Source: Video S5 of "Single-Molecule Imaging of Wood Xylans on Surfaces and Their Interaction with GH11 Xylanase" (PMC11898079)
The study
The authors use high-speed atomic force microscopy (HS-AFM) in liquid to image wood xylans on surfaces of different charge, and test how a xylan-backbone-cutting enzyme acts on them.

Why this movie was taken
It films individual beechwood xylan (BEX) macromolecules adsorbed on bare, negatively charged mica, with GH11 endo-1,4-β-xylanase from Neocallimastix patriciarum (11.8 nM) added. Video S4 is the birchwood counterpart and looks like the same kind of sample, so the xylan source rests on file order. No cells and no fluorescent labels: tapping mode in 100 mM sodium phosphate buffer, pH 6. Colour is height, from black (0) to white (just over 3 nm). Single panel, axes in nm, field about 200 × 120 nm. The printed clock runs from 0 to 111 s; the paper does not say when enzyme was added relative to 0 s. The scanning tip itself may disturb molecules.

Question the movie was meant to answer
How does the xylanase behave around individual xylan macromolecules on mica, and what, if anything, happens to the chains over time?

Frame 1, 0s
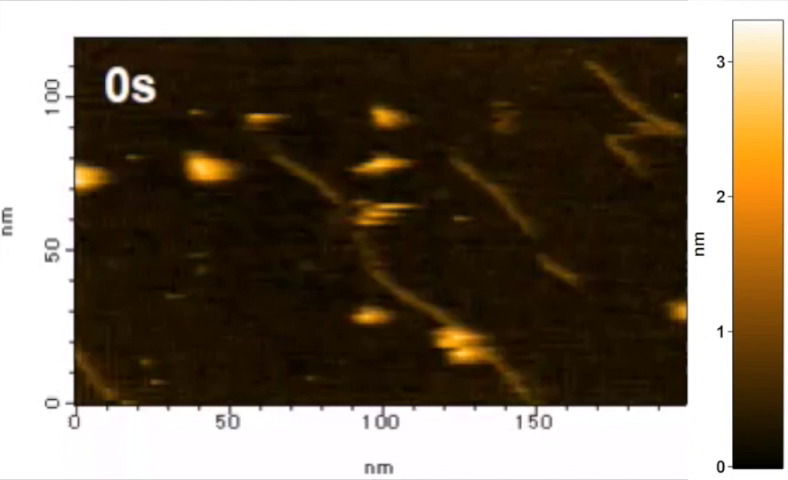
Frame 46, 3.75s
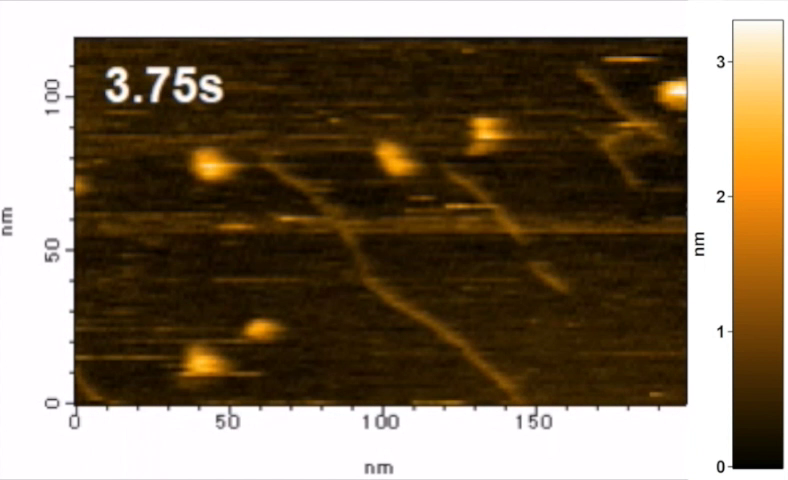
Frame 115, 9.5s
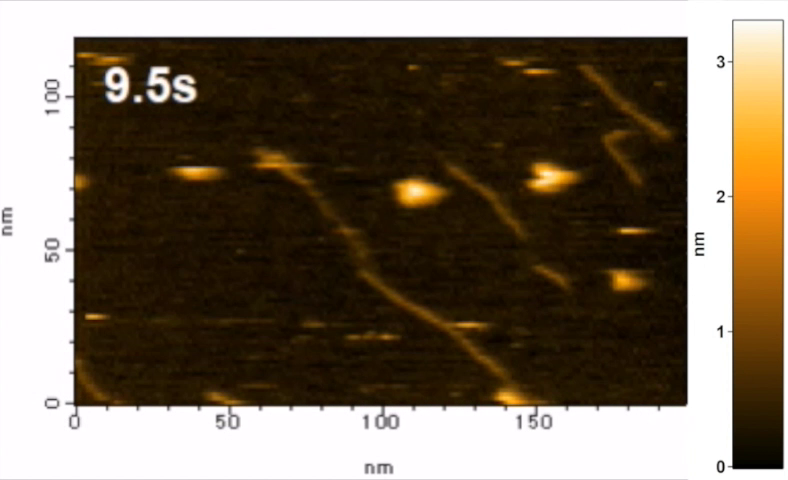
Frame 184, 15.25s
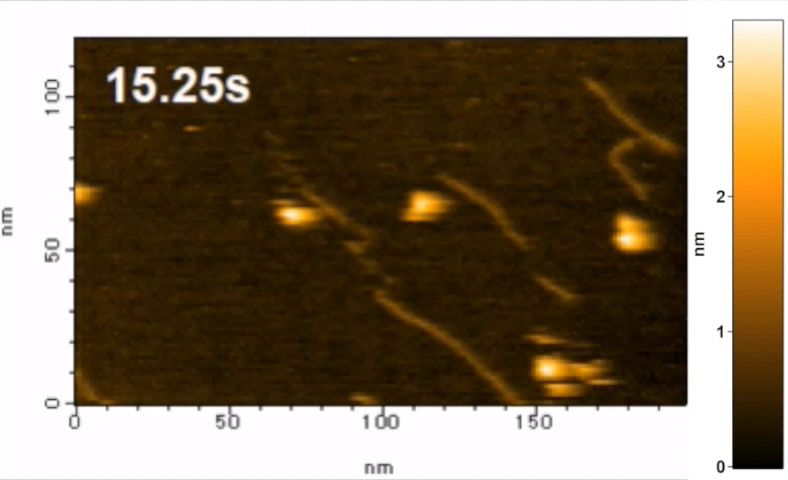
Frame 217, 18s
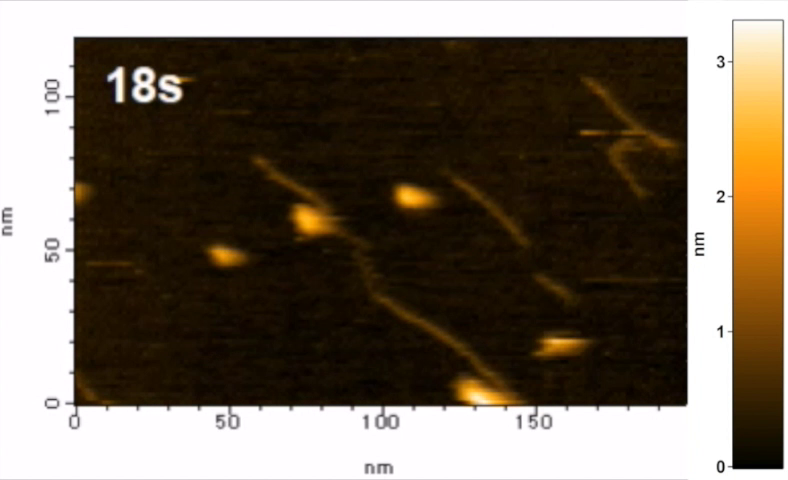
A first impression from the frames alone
Each of three chains has its own recurrent loose segment flanked by firmly held ones. Frames: the long strand's middle repeatedly frays and reconnects while its lower half hardly moves. The neighbouring gap narrows and reopens around 8-11 nm at nearly the same place, and the far chain's junction alternates between zigzag, loop and nothing. Established: wood glucuronoxylan carries charged methylglucuronic acid side groups, and mica is negative. Inference: locally dense side groups, or a fold, could stop a stretch of about 10-20 nm adsorbing, so fluctuation maps might read out substitution pattern along single chains. The neighbouring strand's two pieces may then be one molecule with an unresolved bridge. Fixed mica defects are an alternative.

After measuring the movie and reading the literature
Loose spots in three xylan chains are changeable
In one movie, two wood-xylan chains wobble mainly where they step sideways between firmly held stretches, and these loose spots can become firm or shift; a birch-xylan movie does not show the same link, so it is neither a general rule nor a readable map of side groups.

Xylan adsorbed on mica is expected to lie mostly as flat trains with a few loops. The first reader saw three chains, each with a recurrent loose segment, and proposed that charged side groups set the loose places.

The decisive limits come first. Whether loose sites travel with the chain could not be tested, because no surface landmark exists. And the explanation I favoured, that chains loosen where they leave a shared surface direction, failed its within-chain test in the birch movie S1: 33 of 60 chain-blocks, median 0.03 nm. An earlier pooled comparison there looked positive (12 of 12 blocks), but it mixed different chains. S2 had too few off-axis stretches (2 of 2).

In this movie, recurrence is partly real. Along the long strand, firm stretches moved about 0.25 nm per image and never broke in the first 70 s; the middle moved about 2 nm and was broken in 34-45% of images. Its loose position recurred above the shifted null; the far chain only reached the null's upper limit. The neighbour has a recurrent gap, but nothing above background spans it: 5 of 364 images, against 405 of 405 for firm chain. It may be two molecules.

The loose sites are changeable, in the one chain where this could be followed. A stretch of the long strand loose before 70 s was firm after 93 s, and another loosened when the upper arm jumped about 5 nm sideways. A fixed chemical map does not predict this unless the chain slid.

Geometry describes these chains better. Loose zones lie where the long and far chains step about 9 and 15 nm sideways, and the neighbour's gap has a 5-6.5 nm step. Tilt in one block predicted looseness in the next beyond shift nulls in 3 of 3 chains, modestly (rho 0.34-0.49). Within chains, off-axis ridge moved more in 45 of 45 chain-blocks, which are repeats of at most three chains. But one stretch was loose at little tilt, and looseness itself blurs tilt.

Cause is untested. The shared direction may be a mica axis, as established for amyloid fibrils, or come from rinsing. Tip pushing, which the authors suspect, is not excluded. Enzyme nearness changed little.

The paper already reports flexible segments, trains, loops and tails, without mapping them. Anchored and mobile points along one chain are known for rubber on mica. What is left is a small new case: changeable loose spots at jogs in these beech chains, with the side-group reading unsupported.

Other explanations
1. Side-group substitution pattern carried by the chain (about 0.15). FOR: loose position recurs. The S1 null removes the argument that direction rules in both xylans. AGAINST: one stretch went loose to firm and another firm to loose in the long strand, unless the chain slid, which was not measurable. No test of substitution exists in these movies.
2. Fixed mica defects (about 0.15). FOR: recurrence at nearly one place. AGAINST: far and long loose peaks shifted in opposite senses, 31 to 26-28 nm and about 53 to 57-61 nm; the long peak also wandered (37-61 nm).
3. Tip or scan-direction effect (about 0.2). FOR: the authors suspect tip-induced motion. My earlier argument against it, that near-horizontal chain is firm in S2 and loose in S1, used pooled S1 pixels and is weak after the within-chain null. Not excluded.
4. Enzyme action. Similar with an enzyme near (1.68 nm, 231 intervals) or absent for a second (1.42 nm, 213 intervals), a small difference in its favour. Authors report flexible segments without enzyme. Unlikely as the main cause.
5. Neighbour as two molecules. No bridge above background; steady offset fits one or two molecules. Cannot tell.

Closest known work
Nearest opened: PMC11898079 (source) already reports flexible segments in adsorbed xylan and trains/loops/tails. Left as new: where along three chains looseness sits, and that one stretch switched.
PMC6143511 (opened): AFM video of single rubber chains on mica in organic liquid; trajectories of about 100 points along a chain show carboxyl groups as fixed anchors with mobile parts between. Same kind of anchored/mobile map; there chemistry sets the anchors.
PMC11476711 (opened): amyloid fibrils oriented along mica lattice axes. Same idea of surface-directed orientation; no loose jogs.
PMC4879867 (opened): xanthan stays in place on mica for hours; no local mobility map.
PMC7708982 (abstract only): adsorbed synthetic chain changes from mainly loops to trains.

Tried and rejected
Raw off-axis ridge persistence: rejected, scan streaks create false off-axis ridges. Pooled off-axis against on-axis pixels in S1 and S2 (12 of 12 and 3 of 3 blocks): not confirmed within chains for S1, so withdrawn as support for S1. Bridge across the neighbour's gap: background only, with working controls. Enzyme nearness: weak difference. S1's test is less sensitive than main's (end control 0.22 against 0.87 nm), so its null is not proof of absence. Sliding against the mica, lattice direction, tip force and side-group removal: not testable here.

